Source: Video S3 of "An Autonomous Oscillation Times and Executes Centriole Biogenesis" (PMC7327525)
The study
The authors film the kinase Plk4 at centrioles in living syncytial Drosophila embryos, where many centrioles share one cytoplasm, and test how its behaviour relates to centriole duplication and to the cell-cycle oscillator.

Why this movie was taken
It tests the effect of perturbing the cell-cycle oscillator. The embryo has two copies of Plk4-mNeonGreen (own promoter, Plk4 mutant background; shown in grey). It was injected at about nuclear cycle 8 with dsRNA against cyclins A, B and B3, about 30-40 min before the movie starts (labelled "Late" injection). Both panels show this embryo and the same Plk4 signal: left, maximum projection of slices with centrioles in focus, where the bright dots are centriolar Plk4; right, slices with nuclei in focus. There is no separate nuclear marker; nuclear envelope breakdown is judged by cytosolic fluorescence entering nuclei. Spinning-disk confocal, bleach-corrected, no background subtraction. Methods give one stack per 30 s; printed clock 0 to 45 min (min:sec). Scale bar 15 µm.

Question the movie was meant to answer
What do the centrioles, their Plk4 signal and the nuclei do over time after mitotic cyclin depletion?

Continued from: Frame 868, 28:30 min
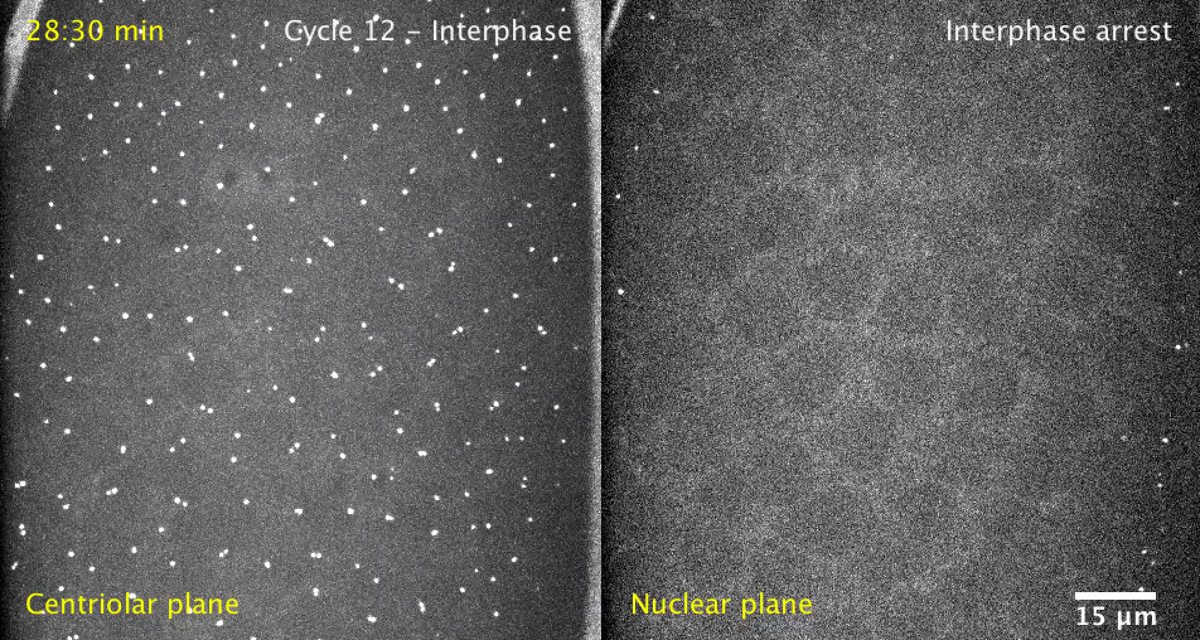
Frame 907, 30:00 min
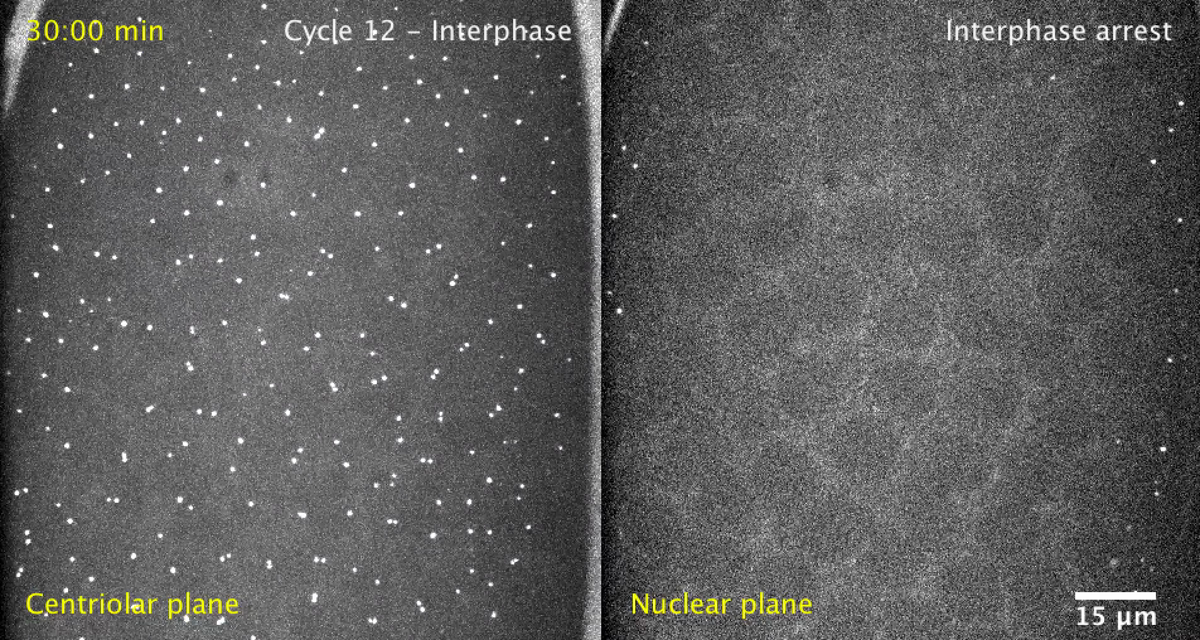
The arrested embryo keeps turning recently disengaged centriole pairs into separate centrosomes, with no mitosis about 27 minutes after the labelled start of interphase. The dots in the same area rise from about 173 to 189, and many pairs widen by roughly half to one micrometre over these 90 seconds, more than the common drift of their neighbours. At least one site that looked like a single elongated dot now resolves into two. Other pairs stay tight, so separation remains staggered. The steady, small steps suggest continued pushing or pulling on microtubules, probably by motors.

Most partners retain Plk4 as they part, but the average dot starts to dim, by about 7% while the haze barely changes. This is small against the uneven flicker of single centrioles, yet it could mark the end of the second phase of recruitment. It does not show whether the daughters have begun building their own daughters.

The nuclei still exclude Plk4 as large discs outlined by brighter cytoplasm; changes in their clarity are no more than focus or noise. None is seen to divide, although the flowing cytoplasm has packed them closer. There are now between three and four centriolar dots per nucleus, above the two per nucleus that this array had at 18:00.

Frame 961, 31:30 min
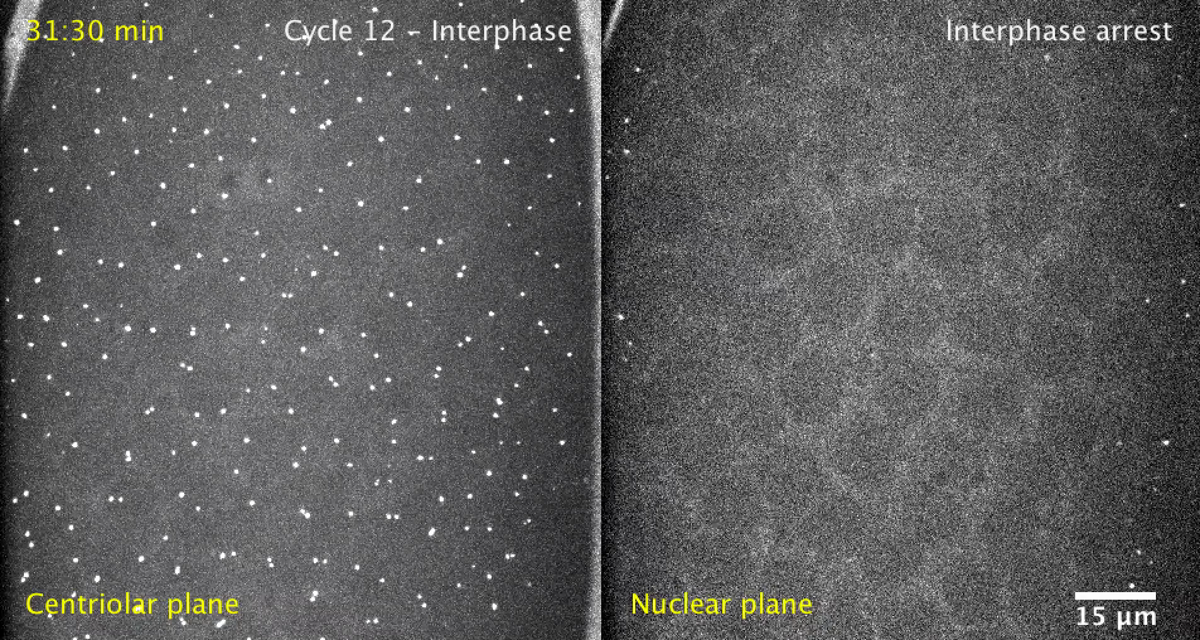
The disengaged centrioles keep spreading into separate centrosomes while the nuclei stay arrested, now more than 28 minutes after the labelled start of interphase. Several pairs that were already 2-3 µm apart widen by about 1-1.5 µm over these 90 seconds, after allowing for the drift they share with their neighbours. Many of the tightest pairs gain only about half a micrometre or less. Pairs that have opened therefore seem to part faster, perhaps because each partner now has its own microtubule aster for motors to act on; this is a guess, as microtubules are unlabelled.

This interval shows mostly spreading: the number of dots stays near 190, so the rise in centriole number has levelled off at about double. Most partners keep Plk4, but the average dot dims by a further few percent while the haze hardly changes, so the slow shared fall continues. The nuclei remain large discs that exclude Plk4, with no envelope breakdown or division, so centrosome separation continues without nuclear division.

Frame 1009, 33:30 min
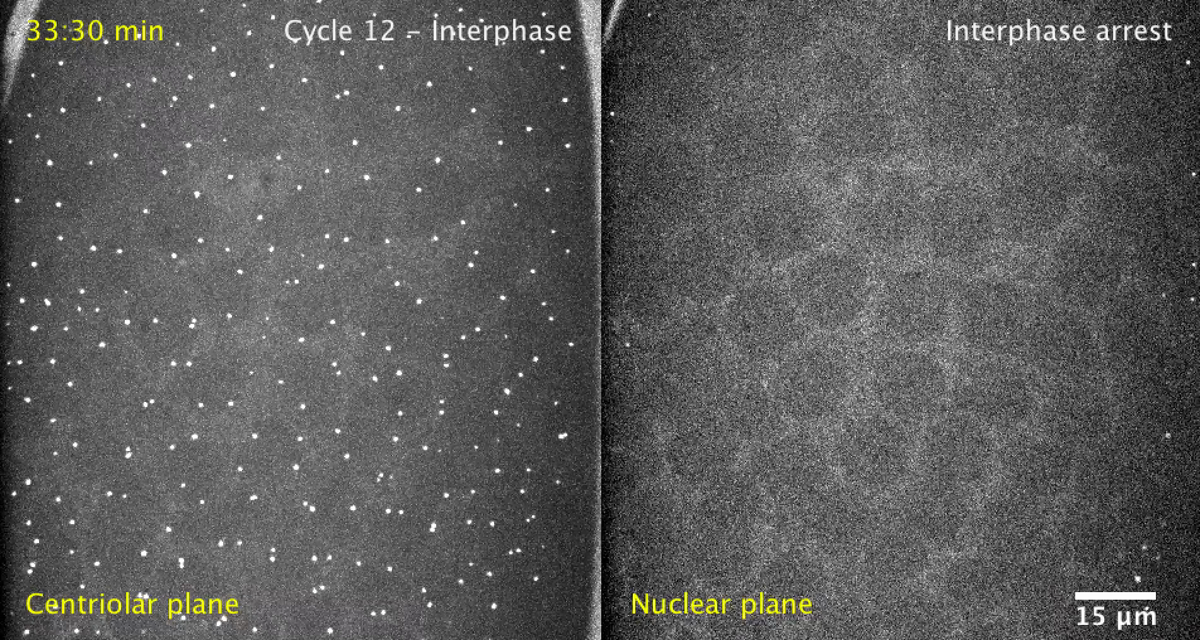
The embryo holds its interphase arrest while the centrioles settle into a more dispersed array, about 30 minutes after the labelled start of interphase. Separated partners open further, some by more than a micrometre, but others remain as tight as before, and much of the movement is a drift shared with neighbours. The number of dots no longer rises, so this round of disengagement is nearly over, with a few pairs lagging behind.

Many centrioles carry slightly smaller, dimmer Plk4 dots than at 31:30. This continues a slow shared fall: the average dot is now about 15% dimmer than at 28:30, while the haze is almost unchanged. A second rise and fall of Plk4 has therefore run its course without mitosis, shallower than the first, although part of the drop could come from pairs that had been blurred together resolving into two dots.

The nuclei stand out as round discs roughly 10-12 µm across that exclude Plk4, so their envelopes are closed. They are larger than the 9 µm or so of 12:00, probably because nuclear import continues without a mitosis to reset their size. Continued rounds of DNA replication are less likely: cycle 12 embryos arrested by cyclin RNAi plus a Cdk inhibitor incorporated almost no nucleotide when labelled about 10 minutes into the arrest (PMC7608951).

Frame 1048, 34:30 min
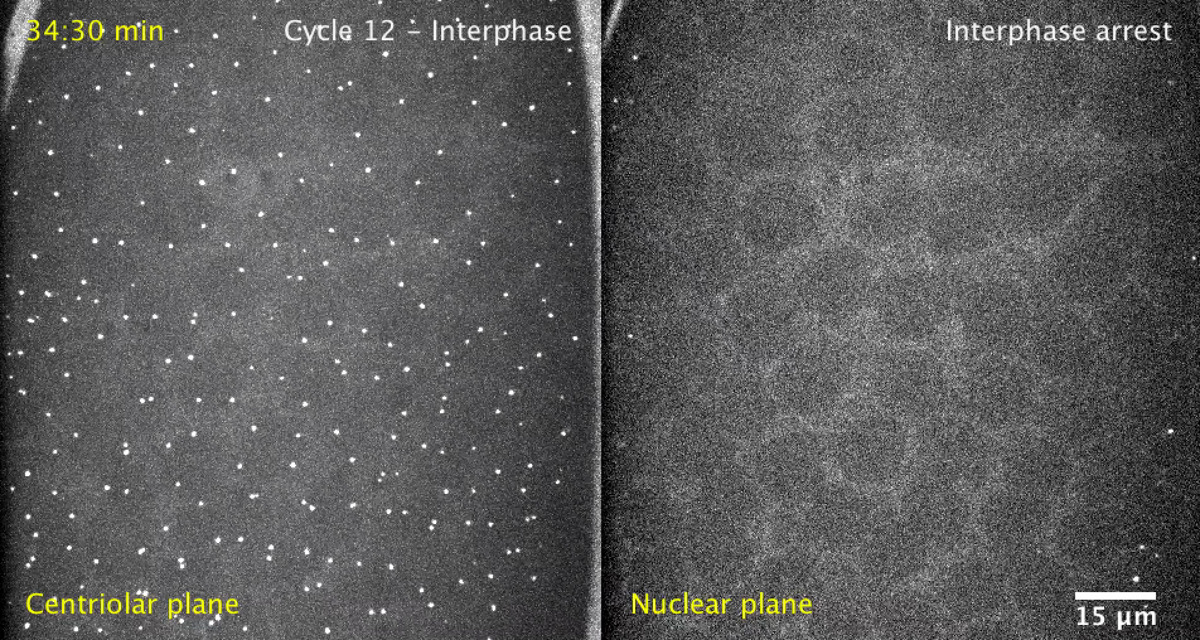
The embryo stays arrested, with little net change about 31 minutes after the labelled start of interphase. Nearly all centrioles move together by about 1 µm, so the shared cortex or cytoplasm is shifting around them. Within that drift, a few lagging pairs open by about half a micrometre, and at least one wider pair seems to gain more. Other partners keep their spacing, and no new group of centrioles splits, which fits a round of disengagement that is nearly finished.

Plk4 stays on most centrioles at much the same level as at 33:30, so the slow fall of the preceding minutes has levelled off well above zero.

Some nuclei that were sharply outlined become vague while neighbours turn into clear Plk4-excluding discs. Envelope breakdown would fill nuclei with Plk4 and normally sweeps through neighbours almost together, so this mixed change more likely reflects nuclei moving in and out of focus. The envelopes probably remain closed, with Cdk1-cyclin activity still too low for mitosis.

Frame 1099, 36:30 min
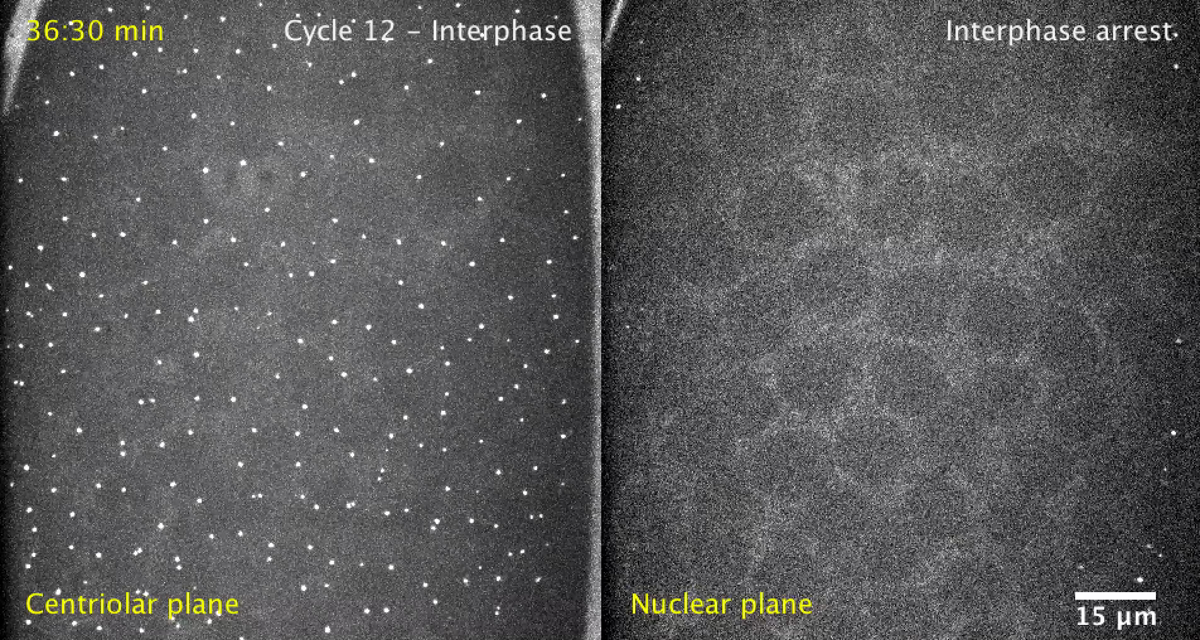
The embryo stays arrested in interphase, about 33 minutes after its labelled start, while a few lagging centriole pairs are still working apart. After allowing for shared local drift, one pair widens from about 2 to nearly 4 µm, and a few tighter pairs gain half a micrometre or less. At least one apparent single now looks like two close Plk4 dots. Others keep their spacing, so this is the slow tail of the earlier disengagement rather than a new wave.

Most centrioles retain Plk4 at similar levels, with no shared rise or fall beyond their uneven flicker. The freed centrioles therefore do not visibly begin another collective round of recruitment, although staggered individual cycles could be hidden.

The nuclei remain large Plk4-excluding discs. Those that were vague at 34:30 become clearer again while others blur, which supports focus shifts rather than envelope breakdown. Cdk1-cyclin activity probably remains too low for mitosis.

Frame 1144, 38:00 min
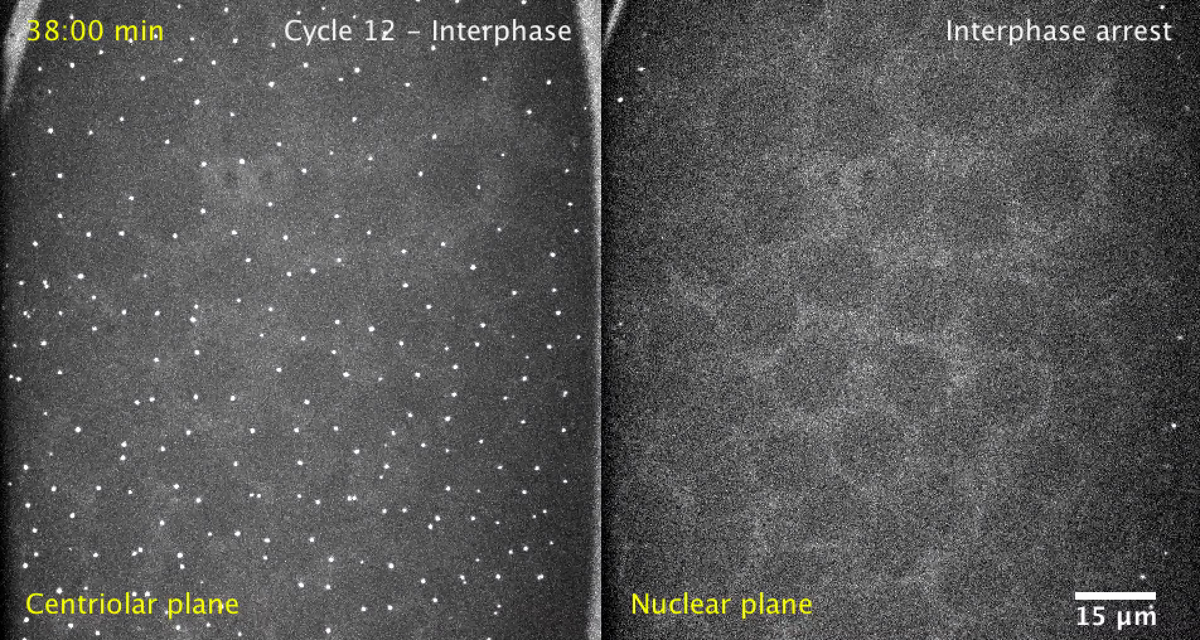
The embryo remains arrested in interphase, about 35 minutes after its labelled start, and changes little apart from a few lagging centriole pairs that continue to part. Beyond the drift they share with neighbours, several close pairs widen by roughly half to one micrometre, while at least two others stay as tight as before. No new group of single centrioles splits, so the disengagement that began around 21:00 is still only tailing off. The tight pairs may not yet have microtubule asters strong enough to drive them apart, but that is a guess.

Most centrioles keep Plk4 at similar levels, with no shared rise or fall to mark another collective round of recruitment. The daughters' retained Plk4 therefore shows that they can bind the kinase, not that they are building new daughters.

The nuclei remain large Plk4-excluding discs. Their outlines sharpen and fade from moment to moment without lasting filling, so the envelopes are still closed and Cdk1-cyclin activity is probably still too low for mitosis.

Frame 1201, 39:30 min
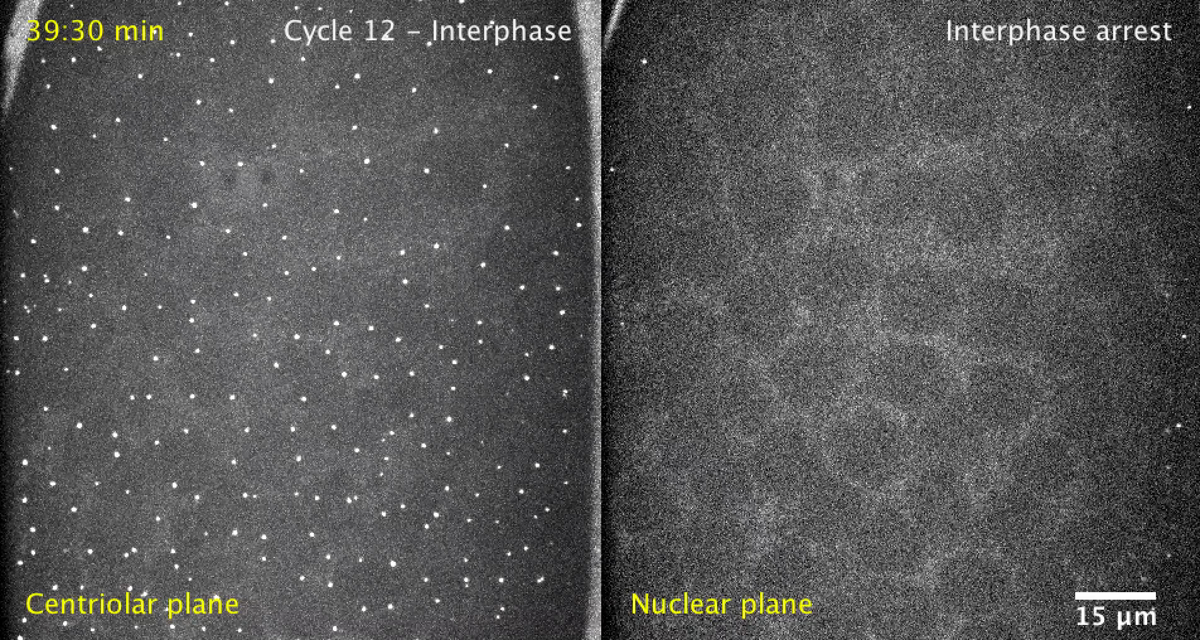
The embryo stays arrested in interphase, about 36 minutes after its labelled start, and changes little. A couple of lagging centriole pairs still part beyond the drift they share with neighbours: one opens from about 2 to 3.5 µm and another gains roughly half a micrometre. At least two tight pairs keep their spacing, and no group of single centrioles splits, so most daughters from this round are probably already free and only stragglers remain.

Plk4 persists on most centrioles at similar levels, without the shared brightening that accompanied the earlier wave of separation. The oscillator that drove the second rise may therefore have weakened or lost synchrony between centrioles, though staggered individual cycles could escape notice here.

Most nuclei blur while a few stay sharply outlined, but they remain large Plk4-excluding discs. Such patchy changes fit focus shifts, not envelope breakdown, so the embryo still shows no sign of entering mitosis.

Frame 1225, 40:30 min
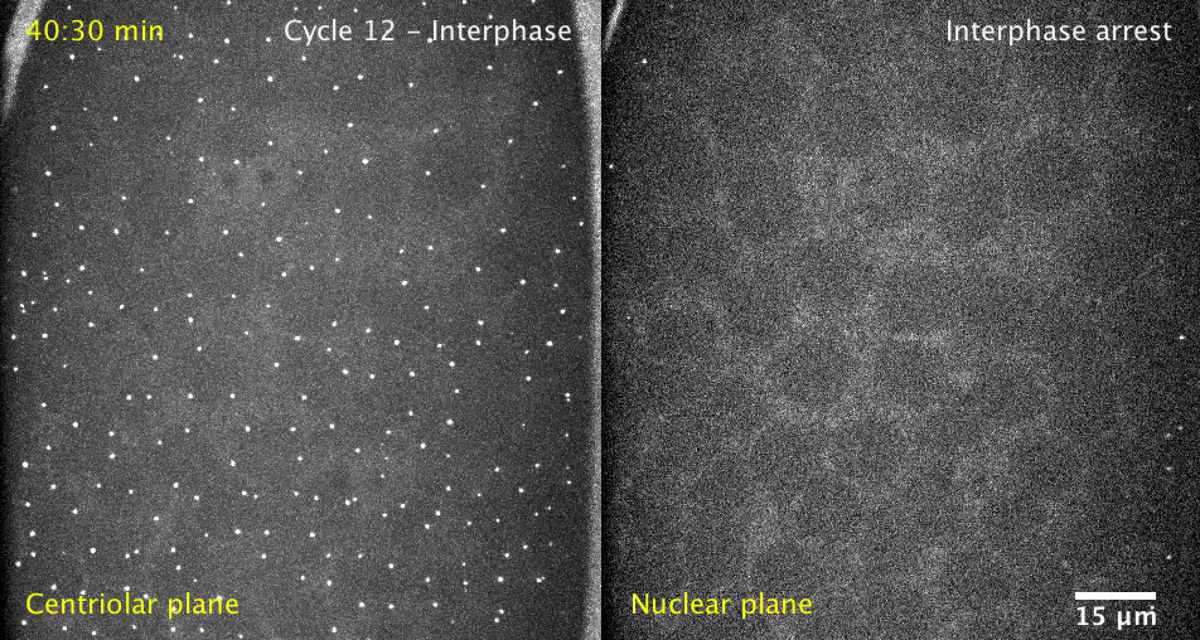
The embryo stays arrested in interphase, more than 37 minutes after its labelled start, and its centrioles change little over this minute. Most shift slightly together with their neighbours. Beyond that drift, a few pairs already 2-4 µm apart seem to gain about half a micrometre, close to the limit of what can be judged here, while at least one tight pair keeps its spacing. No group of single centrioles splits, so the released daughters are at most still being spaced out, probably by motors on their microtubules.

Plk4 remains on most centrioles with only uneven flicker, so a further shared round of recruitment is still not evident.

The nuclei still appear as large Plk4-excluding discs. One that was sharply outlined at 39:30 fades while a neighbour becomes clearer, which again fits changing focus rather than envelope breakdown. Mitotic entry therefore remains blocked, as expected if mitotic cyclins stay too scarce to activate Cdk1.

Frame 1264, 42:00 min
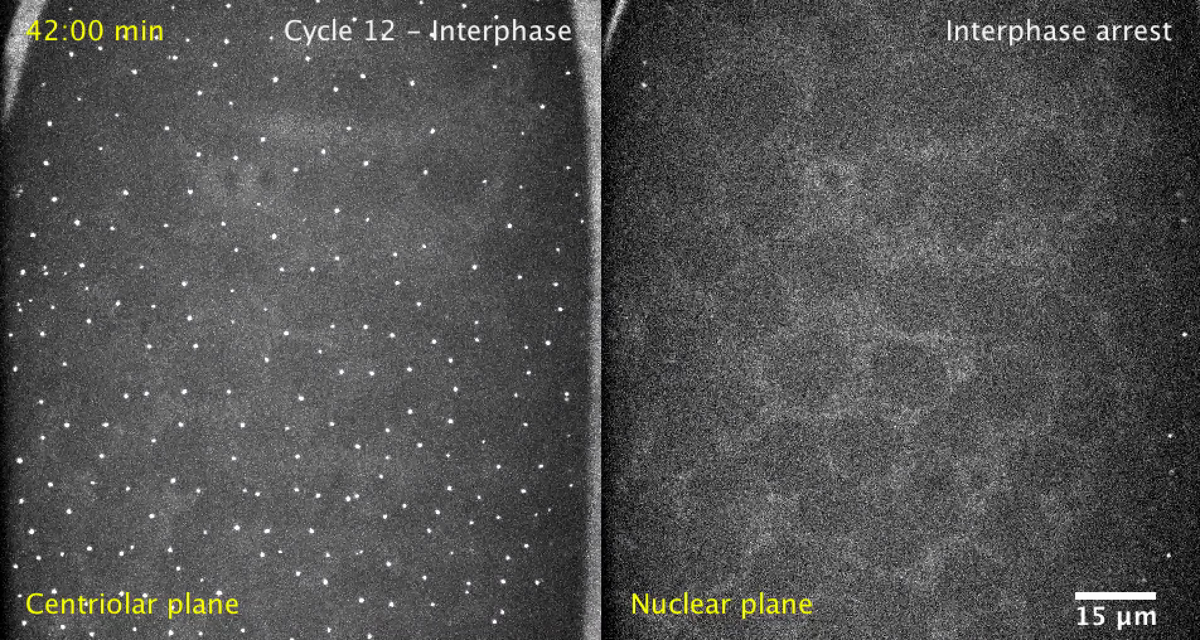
The embryo remains arrested in interphase, about 39 minutes after its labelled start, and changes little. Most centrioles shift by a micrometre or so together with their neighbours. Within that drift, one pair already about 4 µm apart seems to open by a further 1-2 µm, while several tighter pairs keep nearly the same spacing. No group of single centrioles splits. The daughters released earlier are therefore still being spaced out here and there, without a sign that another generation is disengaging.

Most centrioles keep compact Plk4 dots with uneven flicker but no shared rise or fall. Plk4 binding thus persists without mitosis, although any further recruitment cycles would have to be weak or out of step to go unnoticed.

One nucleus becomes a clear Plk4-excluding disc at 41:30 and fades again by 42:00, while another stays sharply outlined. Such reversible changes fit focus shifts and noise; lasting envelope breakdown would keep the nuclei filled, so Cdk1-cyclin activity probably remains below the level needed for mitosis.

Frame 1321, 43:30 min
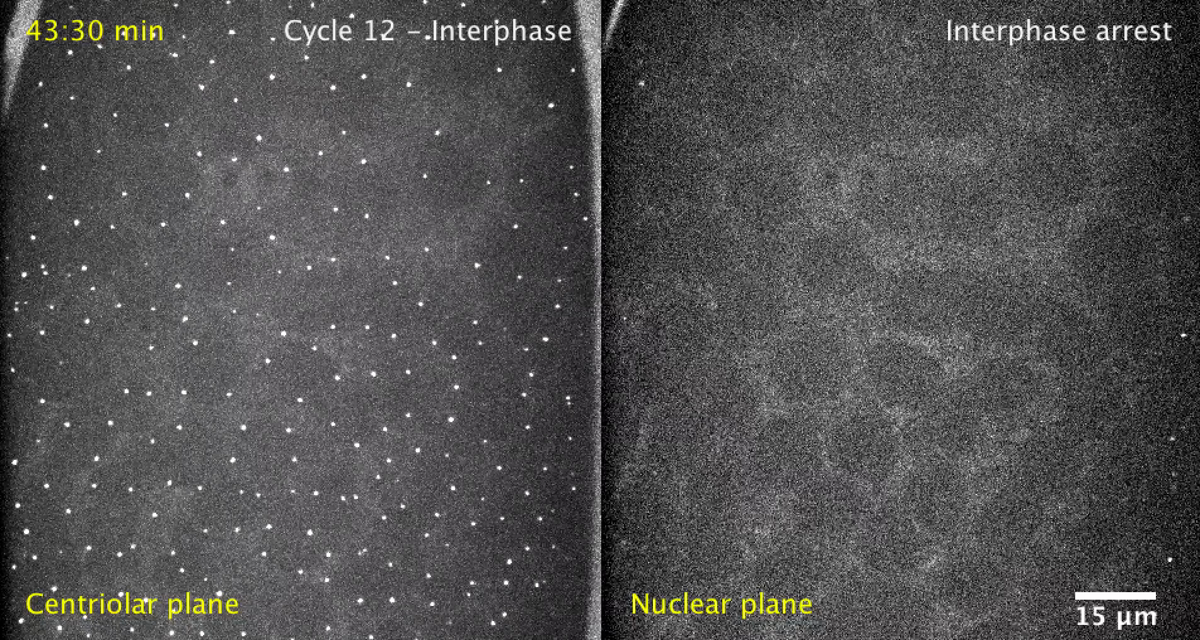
The embryo stays arrested in interphase, more than 40 minutes after its labelled start, and its centrioles change little. Most shift together with their neighbours. Within that drift, one pair already about 3.5 µm apart opens to nearly 5 µm, mostly in the last 30 seconds, while a tight pair about 1 µm apart near the embryo's edge does not part. No group of single centrioles splits, so spacing of the daughters already released continues only here and there.

Plk4 remains on most centrioles with uneven flicker and no shared rise, so nothing signals another collective round of recruitment.

Around 43:00 many neighbouring nuclei stand out together as large Plk4-excluding discs before softening slightly by 43:30. Their return after the vaguer view at 42:00 confirms that the envelopes had stayed closed, and their fading again fits focus or noise. Mitotic entry therefore remains blocked, probably because Cdk1-cyclin activity is still too low.

